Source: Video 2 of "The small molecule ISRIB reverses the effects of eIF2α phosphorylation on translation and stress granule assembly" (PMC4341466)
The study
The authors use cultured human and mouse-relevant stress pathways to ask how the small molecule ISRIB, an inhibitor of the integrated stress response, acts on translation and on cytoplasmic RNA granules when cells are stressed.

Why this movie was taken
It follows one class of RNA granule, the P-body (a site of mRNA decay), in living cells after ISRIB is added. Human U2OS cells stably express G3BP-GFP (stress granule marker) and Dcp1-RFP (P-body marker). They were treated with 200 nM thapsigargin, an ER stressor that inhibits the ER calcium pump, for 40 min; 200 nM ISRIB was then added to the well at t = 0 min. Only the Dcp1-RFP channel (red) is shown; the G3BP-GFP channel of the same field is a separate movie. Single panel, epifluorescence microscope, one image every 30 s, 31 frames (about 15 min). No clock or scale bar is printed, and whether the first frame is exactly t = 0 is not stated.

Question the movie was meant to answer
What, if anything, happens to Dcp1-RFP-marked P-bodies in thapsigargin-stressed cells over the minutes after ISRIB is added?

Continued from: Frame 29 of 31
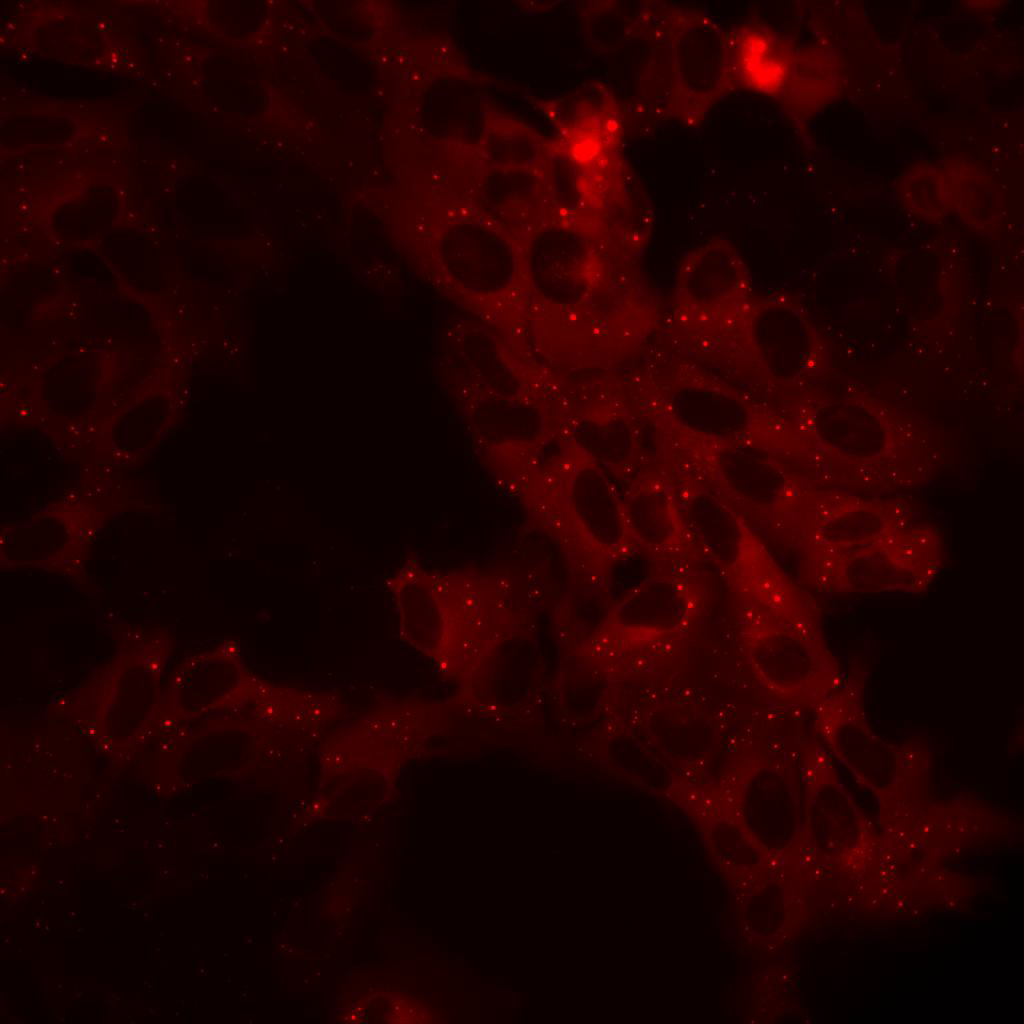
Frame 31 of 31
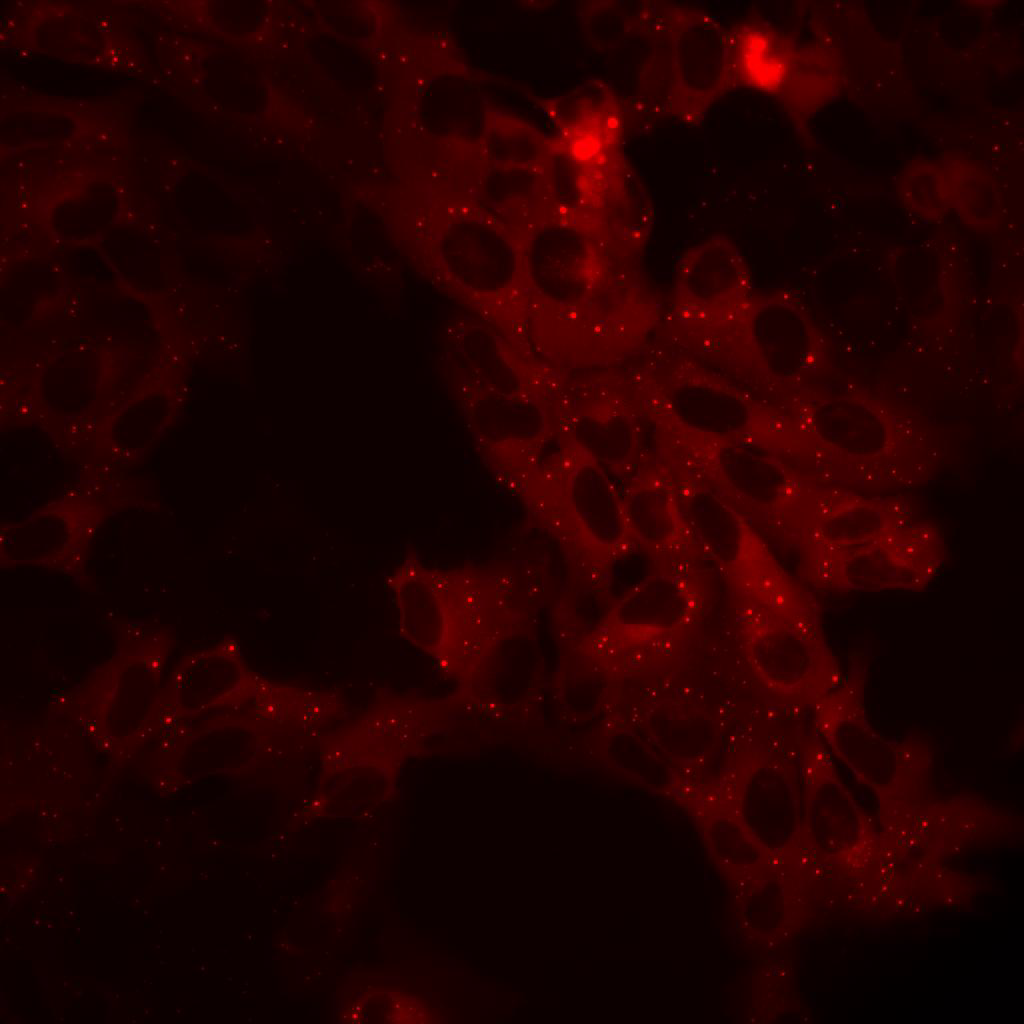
The cells end the movie with their P-bodies intact, about 15 minutes after the first frame. The two large Dcp1-RFP puncta in the big cell and the merged one beside the neighbouring nucleus remain compact. The bright pair in the elongated central cell, which had drawn closer, is now slightly farther apart, so an approach need not end in fusion.

Adding ISRIB does not dissolve these P-bodies over minutes. If anything, detectable puncta are about 10 to 25% more numerous than in the first minute and followed bodies are roughly 15% brighter, while diffuse Dcp1 is flat. The spots have not changed in width, so focus alone is a poor explanation, but with no vehicle control this could reflect ongoing thapsigargin stress as easily as ISRIB.

In the companion G3BP-GFP movie of this field most stress granules disperse by the end; the cell flanking the big cell loses its granules and keeps its P-bodies. The simplest interpretation is that P-bodies, once formed, do not need continued eIF2B inhibition, probably because decapping and repression complexes keep holding their mRNAs. Stable expression of extra Dcp1 might also reinforce them.

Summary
P-bodies are membraneless condensates of decapping factors and repressed mRNA that exchange material with the cytosol. From other work, thapsigargin stress activates PERK, phosphorylated eIF2 inhibits eIF2B, and initiation falls. ISRIB restores eIF2B activity while the ER stress can continue. At the first frame these U2OS cells already held Dcp1-RFP in compact puncta above a diffuse cytoplasmic pool. The puncta persisted in strong and weak expressers alike for 15 min without a sustained rise in diffuse Dcp1, and about three quarters of the clear ones could be followed individually from start to end. Detectable puncta became modestly more numerous and brighter. Some neighbours merged: a pair beside the nucleus next to the big cell at about 5 min, and a pair at the tip of a small cell at about 7.5 min. The two large bodies in the big cell drew about a quarter closer but stayed separate. In the companion G3BP-GFP movie of the same field, stress granules stayed for about 6 min and then mostly dispersed, so the two granule types part ways. P-bodies likely keep a supply of decaying or silenced mRNAs that renewed eIF2B activity does not readily mobilize.

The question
P-bodies persist after ISRIB addition, with no collective dissolution over about 15 min. Frames 1, 9, 17, 25 and 31 show this best, because the large pair in the big cell can be followed throughout. Counts rise by about 10 to 25%, depending on the starting frame, and followed bodies brighten by roughly 15%; diffuse signal and spot width are flat. Whether that small rise comes from ISRIB, continuing stress or imaging is unresolved. This channel does not report translation, but the companion movie shows stress granules dispersing over the same minutes. The cell flanking the big cell is the cleanest case, losing its granules while keeping its P-bodies; the elongated central cell shows no obvious stress granules to begin with. There is no unstressed or vehicle control, so spontaneous stress granule clearance is not excluded, and the exact addition time is uncertain.

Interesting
First, P-bodies appear to fuse. Beside the nucleus next to the big cell, a small body joins a bright one between frames 9 and 11, the product is round, and total Dcp1 signal is conserved for the next ten minutes. At the lower tip of the small cell bordering the open gap, two bright bodies touch by about frame 9 and round up by frame 16. I have high confidence in the first and fairly high in the second; a probable third joins two of three puncta in the elongated cell near frame 28. Fast confocal z-stacks would test whether overlap in depth contributes, and a vehicle control whether ISRIB changes the rate.

Second, the merged punctum moves in the same direction as the nucleus beside it but farther, so the gap between them roughly halves. It may be drawn along perinuclear ER or cytoskeleton; in U2OS cells a third to a half of tagged P-bodies stay on the ER for at least two minutes (PMC10088059). The approach is clear, tethering here is a guess. Imaging ER and microtubules, with nocodazole, would test it.

Third, the spread cell at the group's edge holds many small puncta, while the big cell has two prominent ones. Cell-cycle stage, Dcp1 level or fusion history could set this balance. The difference is clear, its cause unknown. Three-dimensional counts with endogenously tagged Dcp1 and a cell-cycle reporter would test it.

